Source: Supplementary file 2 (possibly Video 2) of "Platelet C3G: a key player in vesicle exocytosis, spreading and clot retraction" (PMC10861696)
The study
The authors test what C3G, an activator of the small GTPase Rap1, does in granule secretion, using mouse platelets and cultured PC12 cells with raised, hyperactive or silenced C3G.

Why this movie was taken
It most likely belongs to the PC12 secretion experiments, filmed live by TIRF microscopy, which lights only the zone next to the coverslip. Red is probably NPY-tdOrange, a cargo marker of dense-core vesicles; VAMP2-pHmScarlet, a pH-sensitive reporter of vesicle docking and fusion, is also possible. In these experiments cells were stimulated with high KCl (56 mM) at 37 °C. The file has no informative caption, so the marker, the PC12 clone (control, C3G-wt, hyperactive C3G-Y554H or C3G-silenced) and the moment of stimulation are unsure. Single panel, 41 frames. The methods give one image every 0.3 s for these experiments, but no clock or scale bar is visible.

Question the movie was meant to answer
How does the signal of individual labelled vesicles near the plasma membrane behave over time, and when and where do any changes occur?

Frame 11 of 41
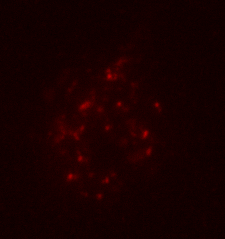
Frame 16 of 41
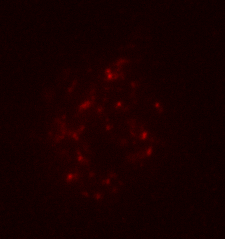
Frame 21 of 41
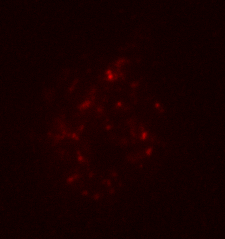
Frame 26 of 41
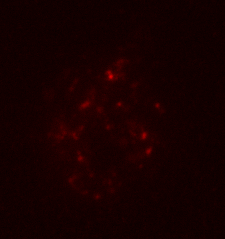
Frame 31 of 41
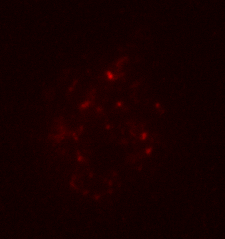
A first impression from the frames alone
A vesicle brightens for seconds, its neighbour closes on it, then one member of the pair rapidly disappears. Seen: the inner vesicle gains signal from about frames 7-9, against the general fading, and is the brightest spot by the mid-20s. The outer vesicle merges with it around frames 29-31. By frames 33-34 only a dim spot near the outer vesicle's original position remains. No flare or expanding cloud is visible, but frame 32 is not in the sheet. Inference: contact just before the loss allows three readings: exocytosis of the inner vesicle, paired retreat, or vesicle-to-vesicle contact that triggers release or undocking. A slow approach followed by a fast end is the best release candidate here, and the approach of the neighbour is an extra clue. It is a single case, so the order may be chance.

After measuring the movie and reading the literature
A brightening vesicle fades beside its surviving neighbour
In one cell, one labelled vesicle brightened in two steps over several seconds and then faded over about four frames with no visible burst of cargo, while its neighbour drifted closer but stayed separate and survived; the fading fits a vesicle backing away from the cell surface somewhat better than release, but this movie cannot settle which.

The test that would decide this, widefield beside TIRF with faster frames, is not possible on this file. What follows is one event in one cell.

A dense-core vesicle seen by TIRF brightens if it nears the glass or if its acidic lumen is neutralised; it vanishes if it releases cargo or backs away. The inner spot of the upper cluster rises about 2.7-fold in two steps between frames 7 and 30 while the cell fades, then falls 198, 154, 104, 48 over frames 30-33. Drift, saturation and bleaching do not explain it; 0 of 8 other followed spots behaves alike. The neighbour really moves: the separation shrinks from 6 to 3.7 px, without fitting bias. Two parts of the first description are wrong. The spots stay separate, and the survivor is the outer vesicle at its new position, with brightness inside its earlier range, so nothing suggests content mixing.

For retreat: the loss takes about four frames without a steep start, the surrounding ring only falls, and no flash precedes the loss. A methods paper on NPY-Venus granules describes a slow rise, no cloud and disappearance as movement without exocytosis; insulin-granule work calls short stays 'visitors'. If the marker is NPY-td-mOrange2, neutralisation gives only 1.6-fold.

Against retreat: the first step was fast, 1.9-fold in 0.9 s, which meets the size and speed of that paper's fusion criterion although the spot then stayed about 20 frames. The spot rose about 20% just before its loss and widened slightly. Non-flash fusion exists, and a soluble cloud can escape within 0.3 s. I put retreat at 55% and exocytosis at 33%.

Neighbour contact as a trigger has one event behind it. The approach began more than ten frames before the loss. My tracker showed more approach before losses in three of three other TIRF movies, but it cannot resolve the known pair and swaps identities, so the idea is untested, not refuted. Brighten-then-vanish spots are clear by eye in one of three other TIRF movies, two of five candidates shown.

Fig 6 of the source paper plots a rise to a peak and decay of single NPY spots and calls the peak the exocytic event. I found nothing there on pairs or retreat in PC12 cells. By inference, a peak-aligned readout with no cloud test could admit visitors such as this one may be. The behaviour of the single vesicle is a known kind under either reading.

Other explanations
(1) Exocytosis of the inner vesicle, about 33%, including an early pore opening with delayed release. For: full loss at a fixed bright spot, rise just before it, slight widening, non-flash fusion exists with this marker, cargo can escape between 0.3 s frames, and it fits the source paper's own peak-then-decay criterion. Against: no cloud; loss not steepest at onset; Barg-lab work picks exocytosis by loss within one or two frames (at its own frame rate). File 1 has one loss in a single frame (core 149 to 78), itself unclassified. (2) Neighbour contact triggers release or undocking, about 4%, 1 event. For: separation falls before the loss. Against: still resolved at 3.7 px; outer amplitude stays in its earlier range, so no sign of content mixing; approach began >10 frames before. At an assumed 65-100 nm/px the centres are 240-370 nm apart. (3) Sideways move into the neighbour or overlap of a third vesicle, about 4%: the fading centroid shifts that way, but the outer spot gains no brightness. (4) Paired retreat, about 2%: outer vesicle stays. (5) Bleaching, focus, drift or editing artefact, about 2%: unlikely.

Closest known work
Nearest: PMC2597054 (passages opened): NPY-Venus granules in MIN6 cells; slow rise, no cloud, disappearance = movement/retrieval without exocytosis. Same signature; differs in cell, fluorophore and no neighbour; our early fast step does not fit it well. PMC6829663 (passages opened): insulin granules staying <25 s are 'visitors'; undocking scored; exocytosis is loss in one or two frames. PMC4474633 (opened): NPY-td-mOrange2, flash and non-flash release, 1.6-fold pH response. PMC3237607 (passages opened): PC12 ANF-EmGFP spots appear and disappear, read as secretion. PMC11795275 (passages opened): probes for compound exocytosis. PMC10861696 is the source. Left as new: only a possible link between neighbour approach and loss, n = 1 and unsupported; no paper in my searches reports it, but these cover titles and abstracts only.

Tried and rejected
Neighbour test by automatic tracking, rejected: it fails its positive control, giving 12.2 px as the nearest neighbour of the known pair, and crowded spots swap identity, mimicking loss and approach. Its numbers, which lean against my dismissal: neighbour within 5 px at loss versus control 0.14 v 0.03 (file 1), 0.15 v 0.10 (file 3), 0.10 v 0.00 (file 4), 0/3 v 0.06 (main); approach >=1 px over 6 frames 8/25 v 0.26, 7/17 v 0.20, 3/6 v 0.15, 0/3 v 0.19. A check's drop test found this event as its only main-movie hit; a check's looser test found 3 main-movie losses, 1 of 3 brightened >=1.5-fold. Searched for and not found: one-frame flash at the loss, ring cloud. A check failed on a syntax error and was rerun as 31. The lower-left spot fades 57 to 19 over about f17-29 with drift, slower and a different kind. Not run: an alternative exponential versus linear fit, pointless on four points.

